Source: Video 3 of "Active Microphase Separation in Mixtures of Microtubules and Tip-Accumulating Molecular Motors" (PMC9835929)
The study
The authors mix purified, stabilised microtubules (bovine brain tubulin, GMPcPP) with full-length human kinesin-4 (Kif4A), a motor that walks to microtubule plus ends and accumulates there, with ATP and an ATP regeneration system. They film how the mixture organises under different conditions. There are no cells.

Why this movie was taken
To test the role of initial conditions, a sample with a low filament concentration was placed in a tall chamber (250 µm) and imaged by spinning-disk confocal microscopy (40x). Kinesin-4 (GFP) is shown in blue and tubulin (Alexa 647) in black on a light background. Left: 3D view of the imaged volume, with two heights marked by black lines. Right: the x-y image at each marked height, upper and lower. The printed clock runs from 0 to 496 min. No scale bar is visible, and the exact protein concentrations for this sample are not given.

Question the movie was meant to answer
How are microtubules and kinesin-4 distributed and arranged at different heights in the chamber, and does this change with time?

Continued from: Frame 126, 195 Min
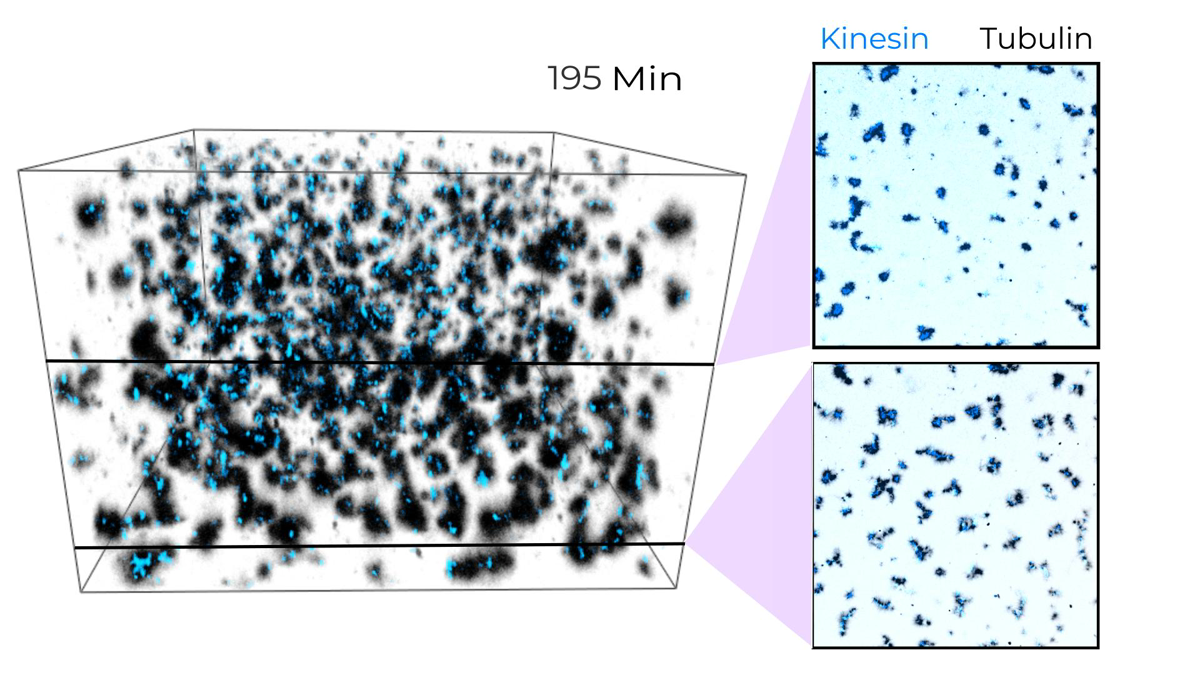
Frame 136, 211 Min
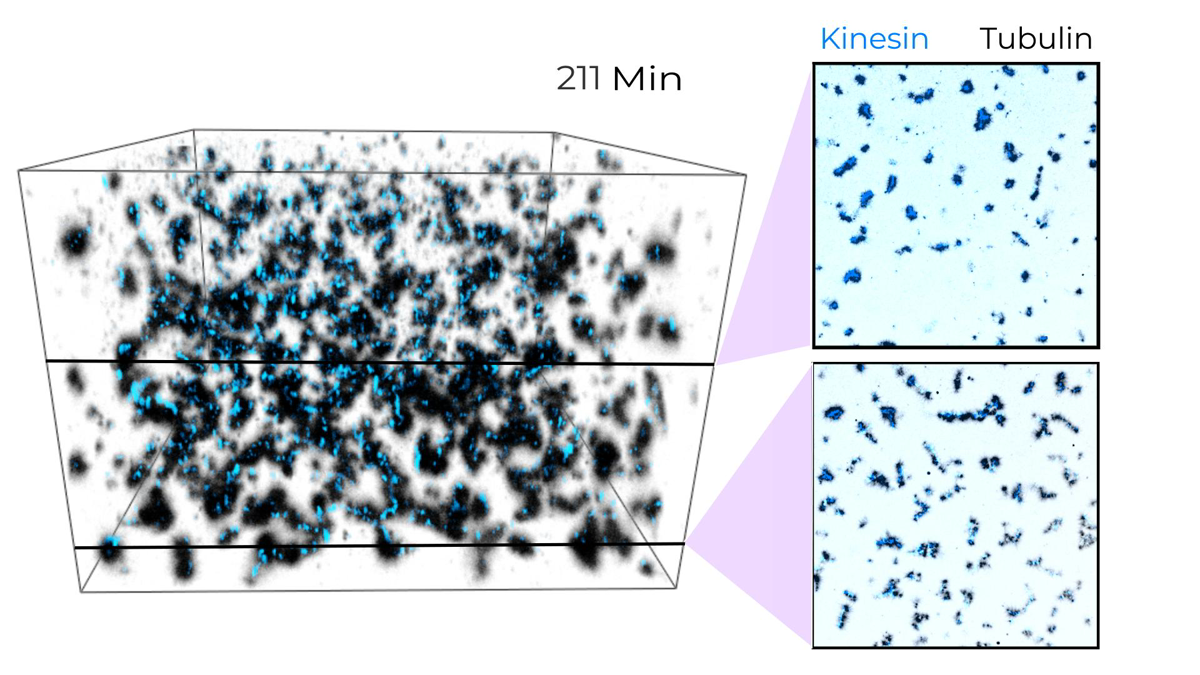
The asters in the lower chamber are linking into chains, so joining now produces extended structures as well as bulkier lumps. In the lower plane a bar present by 206 min lengthens by about a fifth into a knobbly chain at 211 min, and other clusters become elongated or branched. In the long chain kinesin forms a patchy line along the middle with tubulin on both sides. Kinesin-4 has therefore probably drawn the plus ends of neighbouring asters into one line, and addition at chain ends outpaces any rounding up.

Just above the lower plane, bodies that were mostly separate at 200 min appear as curved, joined strands by 211 min. Projection overlap exaggerates this, but the lower plane supports local linking, though not one continuous network. The upper plane, being sparser, still holds mainly compact bodies and a few short rows that may not last.

The joined pair near the floor loses its shape by 206 min, and the sinking candidate beside the front corner dims and is no longer recognisable at 211 min, so neither firmly shows lasting attachment or settling.

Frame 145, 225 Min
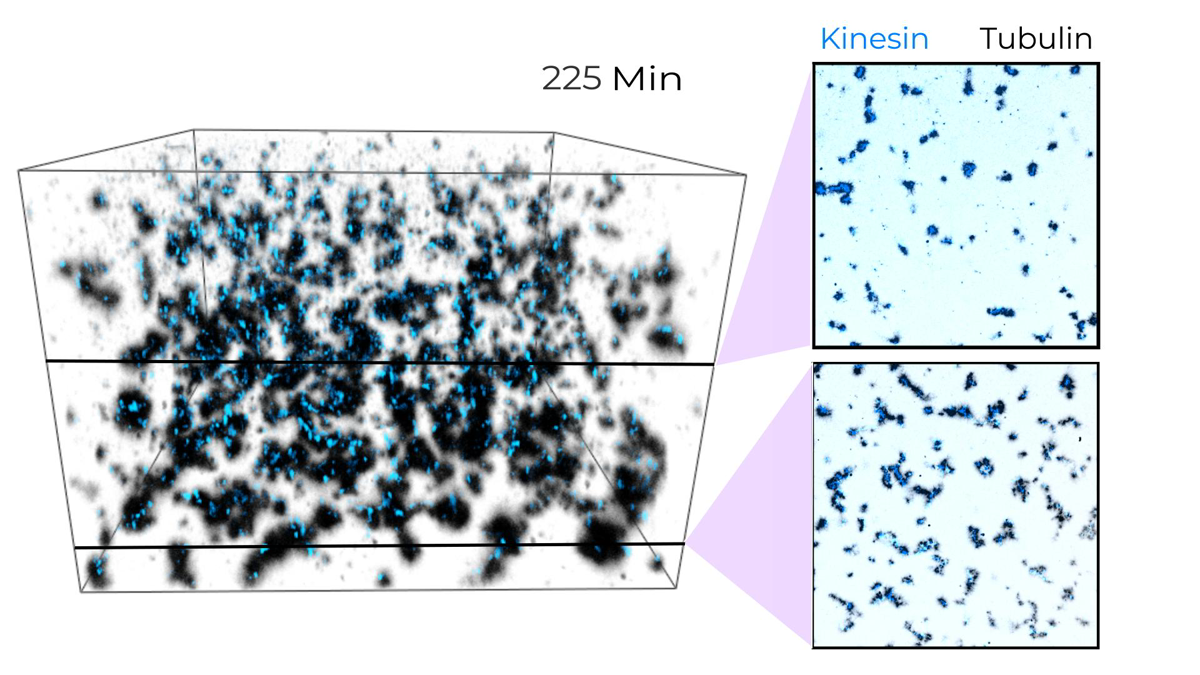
The linked asters in the lower plane are holding together while more join them. The long chain from the last note is still recognisable through 225 min, though its outline bends and breaks up in places, and a second bar lies beside it by 220 min and remains. Many other clusters are now hooked or branched, with several kinesin spots each. This persistence favours real attachment, probably kinesin-4 bridging neighbouring asters' filaments, over chance alignment. Gaps still separate the clusters, so the linking remains local.

Not every composite stays extended. Just below the upper marked height, a body that is compact by 216 min becomes rounder, with kinesin gathered toward its middle, by 225 min. It also shifts steadily downward, making it a better sinking candidate, though drift toward the viewer could mimic this.

The top of the volume thins modestly while bulkier, joined bodies occupy the lower half, consistent with fusion and slow settling together. The sparser upper plane has only compact clusters and short bars, probably because asters there meet less often.

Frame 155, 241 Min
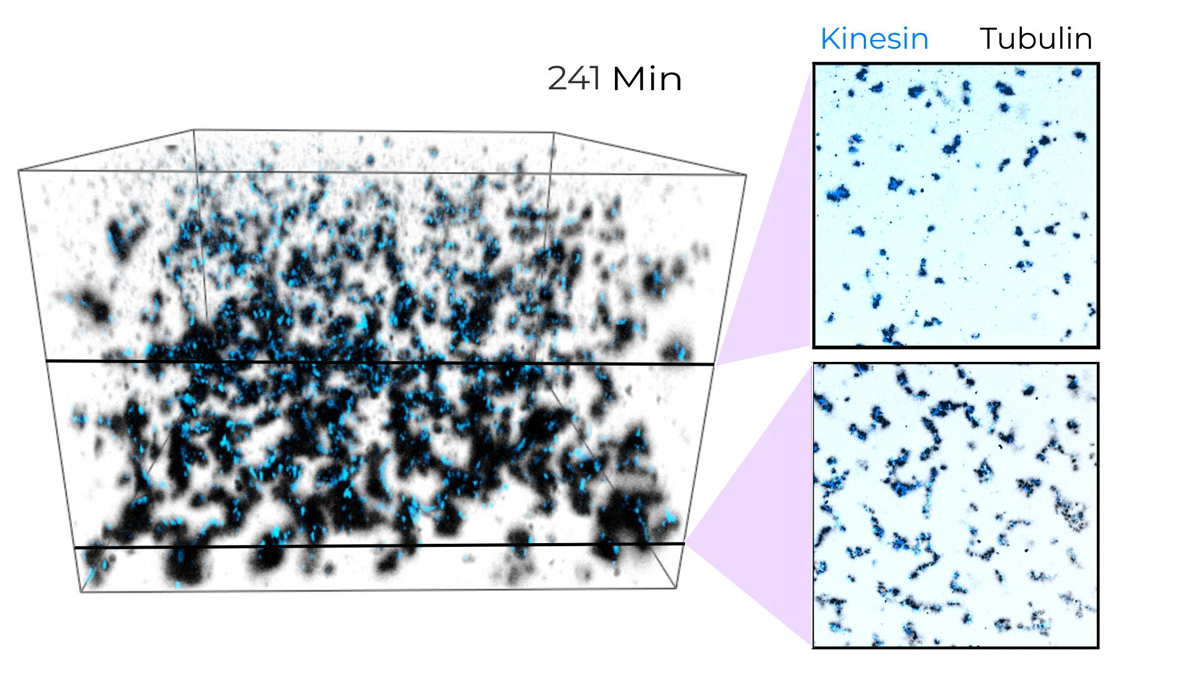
The linked asters in the lower chamber are joining into longer, branched chains. In the lower plane, a row of clusters and the group beside it, separated by gaps at 225 min, come together step by step into a winding, nearly continuous chain by 241 min. Neighbouring clusters, including the second bar, largely keep their places, so the chain probably formed as asters already close together bridged short gaps through kinesin-4, rather than by wholesale drift. Some gaps remain, so the linking is more extensive but not yet one network.

The upper plane behaves differently: bars seen at 233 and 236 min are gone by 241 min, leaving mostly compact, scattered bodies. Rapid turnover suggests that freely suspended composites drift or sink through this plane, though tilting could also hide them. Between them, tiny specks carrying both tubulin and kinesin are becoming more numerous, from about 110 to 160 in the plane, so some material there is condensing on a much smaller scale than the asters. The top of the volume thins further while joined strands crowd the lower half, and near the floor a large mass bulks up, consistent with arrivals from above as well as merging.

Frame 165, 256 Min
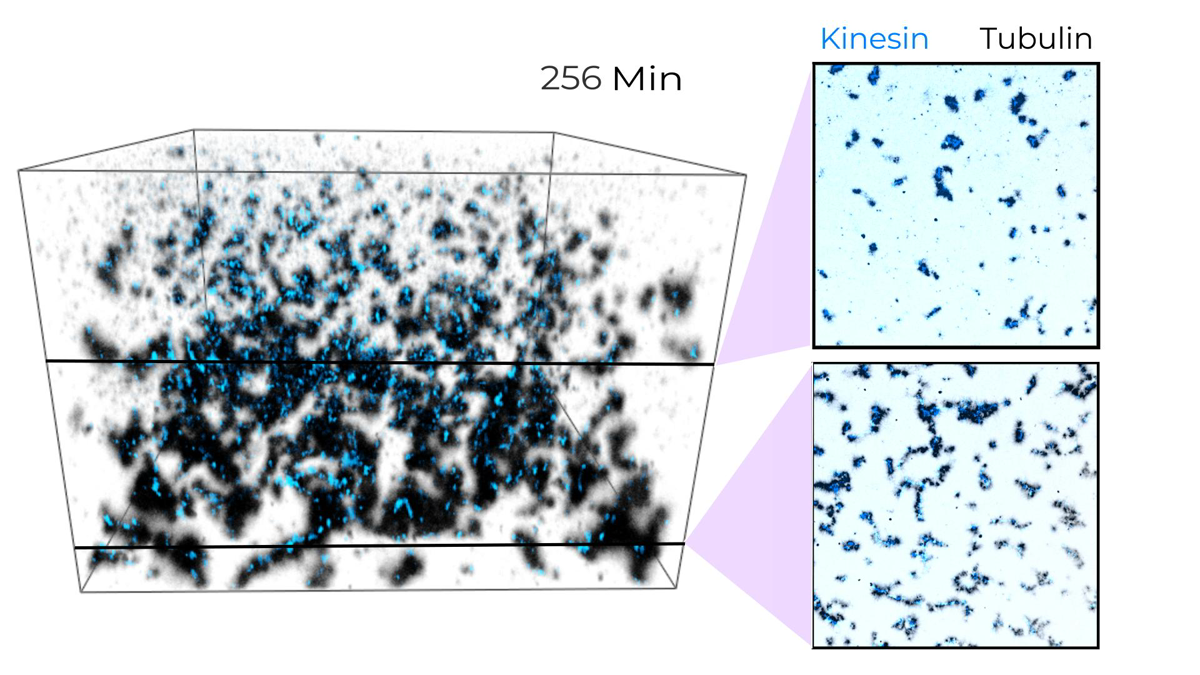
The linked asters in the lower chamber are thickening and rearranging as well as lengthening. In the lower plane, part of the winding chain gathers by 252 to 256 min into a broad, kinesin-rich clump with a knobbly branch still beside it, while gaps open elsewhere along its path. Probably kinesin-4 bridges more filaments between touching asters and draws them closer, shortening some links and straining others, though new arrivals could also add bulk. The chain was therefore less settled than its near-continuity at 241 min suggested.

Near the floor, two bodies still distinct at 252 min form one long strand by 256 min, consistent with end-to-end joining, although projection overlap could contribute. Above them, joined masses enclose larger clear spaces, but the lower plane still shows separate clusters rather than one network.

The upper plane keeps fewer bodies, including some large lobed composites, and the top of the volume thins further. Fusion and slow settling together remain the best explanation.

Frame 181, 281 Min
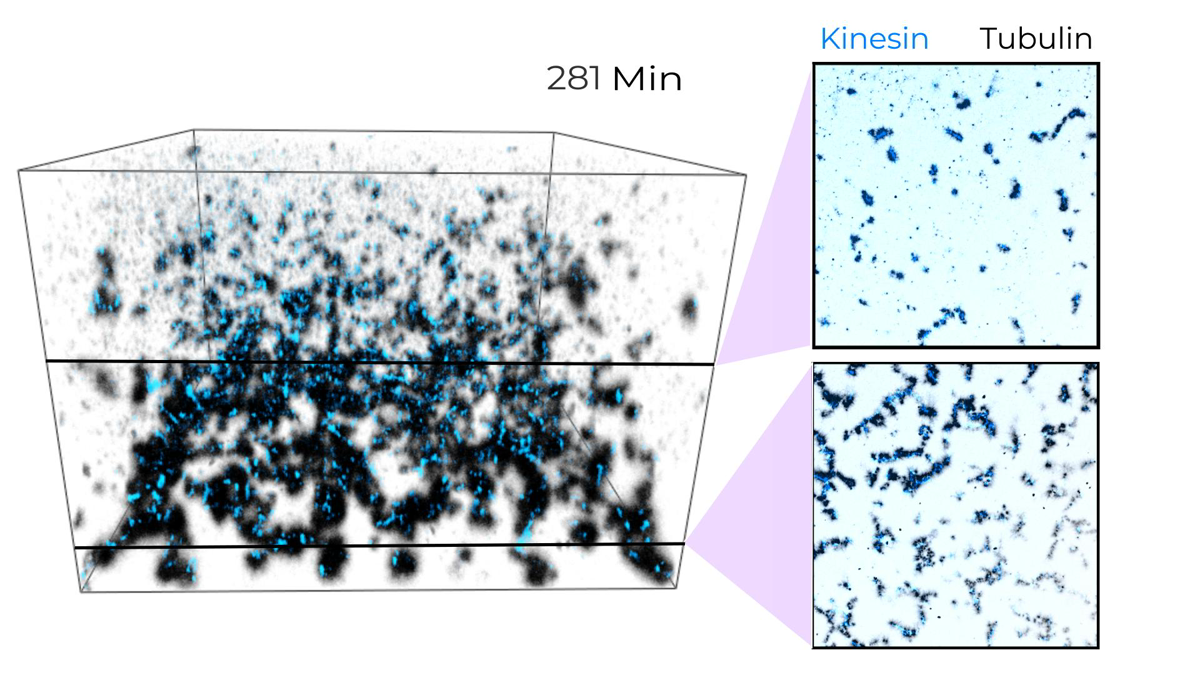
The linked asters in the lower chamber are consolidating into thicker strands. In the lower plane, bodies that were still patchily separated through 274 min come together by 281 min into several long chains, including a stout bar and a branching strand on the same side. Each has a patchy but nearly continuous line of kinesin down its middle, flanked by tubulin, as expected if kinesin-4 gathers the plus ends of joined asters into one extended core. Elsewhere in that plane thinner branches remain broken by gaps, so linking is uneven and still not one network.

In the volume, a loop of joined material around a clear space forms by 274 min and is still recognisable at 281 min, supporting durable links, although overlap could help close it. Much of the dense lower mass now follows the receding floor edges, so it may be a layer near the floor seen obliquely, rather than a column of suspended strands.

The top thins further, consistent with slow settling. The upper plane's smooth elongated bodies of 269–274 min are mostly gone by 277 min, yet a winding chain is present at 281 min, so suspended asters can also link. Tiny specks there keep multiplying, to about 260, so the fluid is gaining small assemblies while it loses large ones.

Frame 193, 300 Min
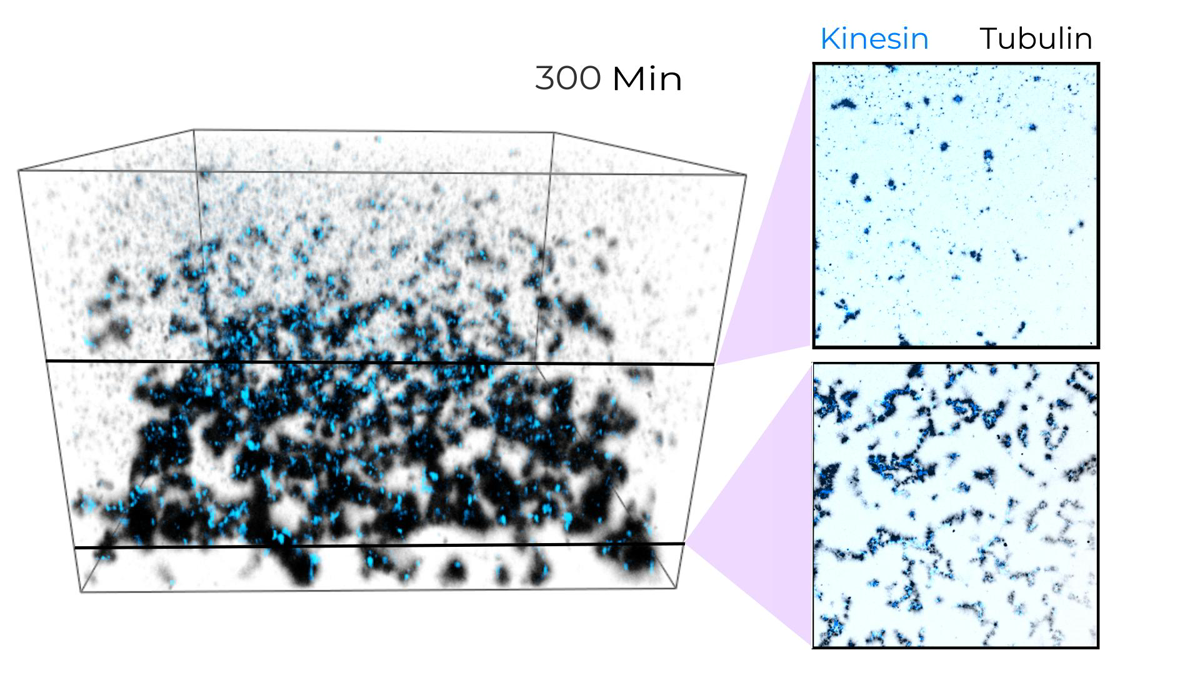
The upper half of the chamber is losing its larger asters, as expected if joined assemblies sink. In the volume the clearing works its way down from the top and reaches the middle of the view by about 290 to 300 min. In the upper plane the winding chain lasts through 288 min and is gone by 291 min; by 300 min the remaining clusters are fewer and mostly small. Fusion alone would leave bigger bodies there and would not clear from the top, so export downward is now the better explanation, although the chain itself can't be followed.

Meanwhile fine specks in that plane increase by nearly half, to about 380. They are therefore not simply small asters left behind when the large ones sank. They probably condense from filaments and motors that asters no longer sweep up, though shed fragments or slow protein aggregation could also supply them.

In the lower plane, kinesin-4 probably keeps tightening existing links: the stout bar and its neighbours gather into a curved, then broad, knobbly clump by 300 min. Nearby branches shift and gaps persist, so linking remains local. The loop in the volume holds until 288 min but loses its shape afterwards. The marked lines give height only at the front face, so much of the dense mass seen behind the upper line lies lower, in a thick floor-side layer.

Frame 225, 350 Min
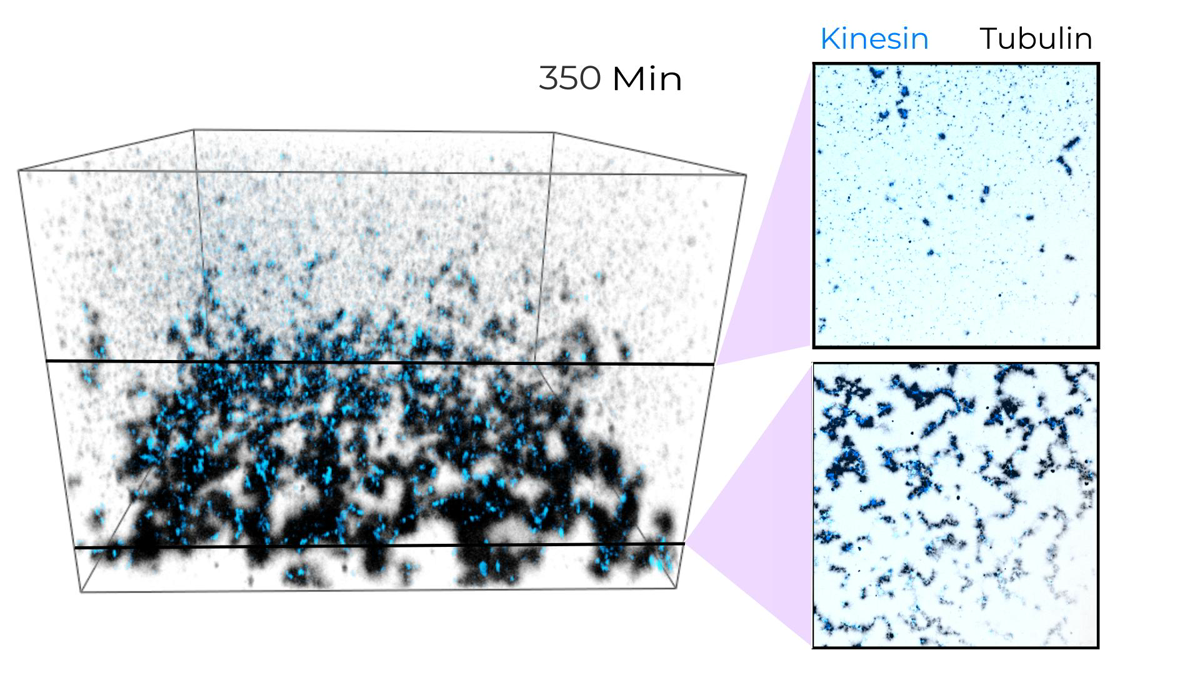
The chamber is separating into a floor-side layer of linked asters beneath fluid that holds mostly fine specks. Between 300 and 350 min the mid-size bodies above the layer thin out steadily, and its fuzzy upper boundary drops and sharpens until the mass largely follows the floor's outline. This strengthens the settling reading for the large assemblies. The specks do the opposite: in the upper plane they increase by about half, to roughly 590, and each stays about as bright as before. New ones are therefore forming or arriving there, and they are probably small enough for diffusion to keep them afloat. The upper plane still gets occasional composites that change or disappear between views, so a few stragglers probably still drift through, with too few neighbours to build a network.

In the lower plane, clusters join gradually into longer, winding, branched chains, clearest from about 333 min, and even the sparser side carries thin strands where short pieces lay. That side is also imaged more dimly, which exaggerates how thin its strands look. Kinesin-4 probably bridges adjoining asters along each chain. Near the front of the floor, separate bodies also give way to broader masses. Gaps persist in that plane, so whether the layer is connected through its depth remains unresolved.

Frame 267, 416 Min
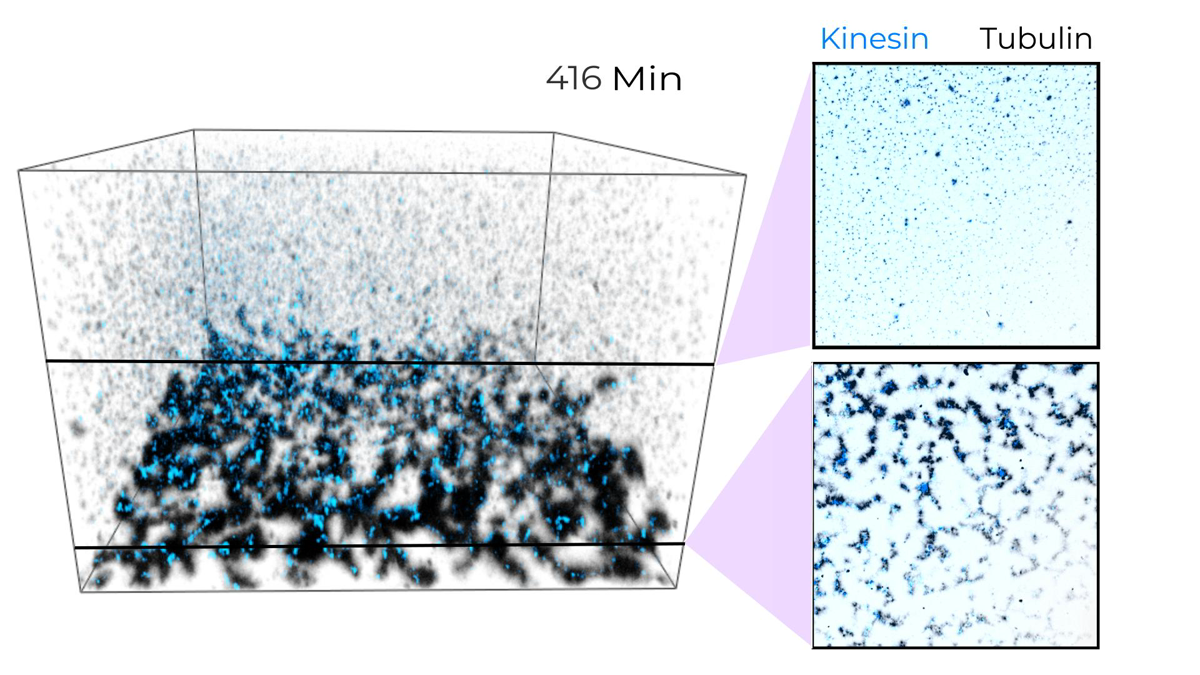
The two large-scale populations are now almost fully separated: linked asters line the floor, and the fluid above holds almost only fine specks. The upper plane loses its remaining composites gradually from 361 min, with a few compact ones lasting to 405 min and hardly any at 416 min. Stragglers above the layer thin out too, as expected if the last large asters are sinking. The specks keep increasing, from about 590 to 820 in the upper plane, but do not grow individually as the early ones did. Each may be too small or too poor in active motor to hold on to its neighbours, or they may not be asters at all.

The layer itself is still active. More masses fill the floor's front edge by 383 min, and clear spaces between joined strands open and change shape through 416 min. In the lower plane the covered area stays nearly the same, but the chains break into more pieces, and their typical length falls by roughly a third. With little new material arriving, kinesin-4 probably pulls some links tighter and strains others until they part, although strands shifting out of this thin plane would also look broken. Connection through the layer's depth therefore remains unresolved.

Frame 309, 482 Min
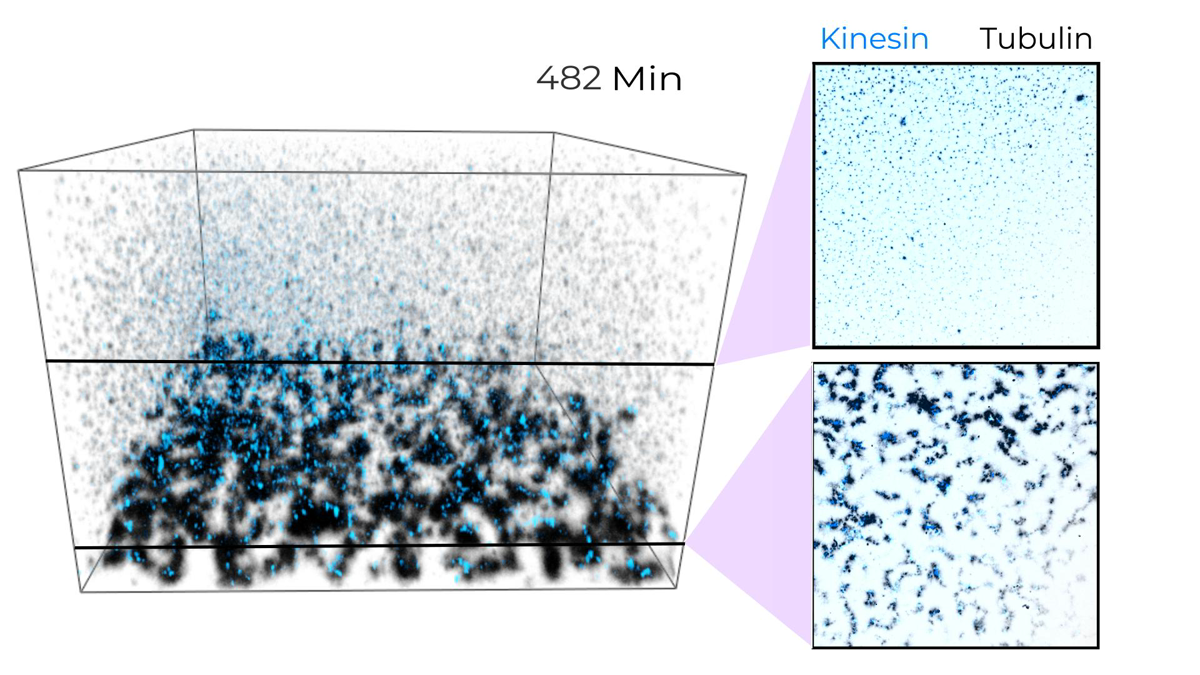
The supply of sinking asters is nearly exhausted, so the floor-side layer now changes mainly by rearranging what it already holds. Between 416 and 482 min its upper boundary barely moves. The upper plane keeps only a few compact bodies, including one present from about 460 min, while its fine specks still increase, more slowly than before, to nearly 1,000.

In the lower plane the amount of material, the number of pieces and the length and thickness of the strands fluctuate without a clear trend. Individual chains nonetheless come and go: some lengthen near 436 min and others are short, thick islands by 482 min. The pattern now changes more over 15 min than it did around 300 min, so the layer has not locked into a fixed network. Kinesin-4 probably keeps pulling bridged asters together and breaking weaker links at a similar rate, though strands tilting out of the plane would add to the turnover. In the volume, the large clear spaces of 416 min close or break into smaller ones, and upright, stump-like masses stand along the front edge. Axial blur could exaggerate that uprightness. Links above or below this plane could still connect the layer.

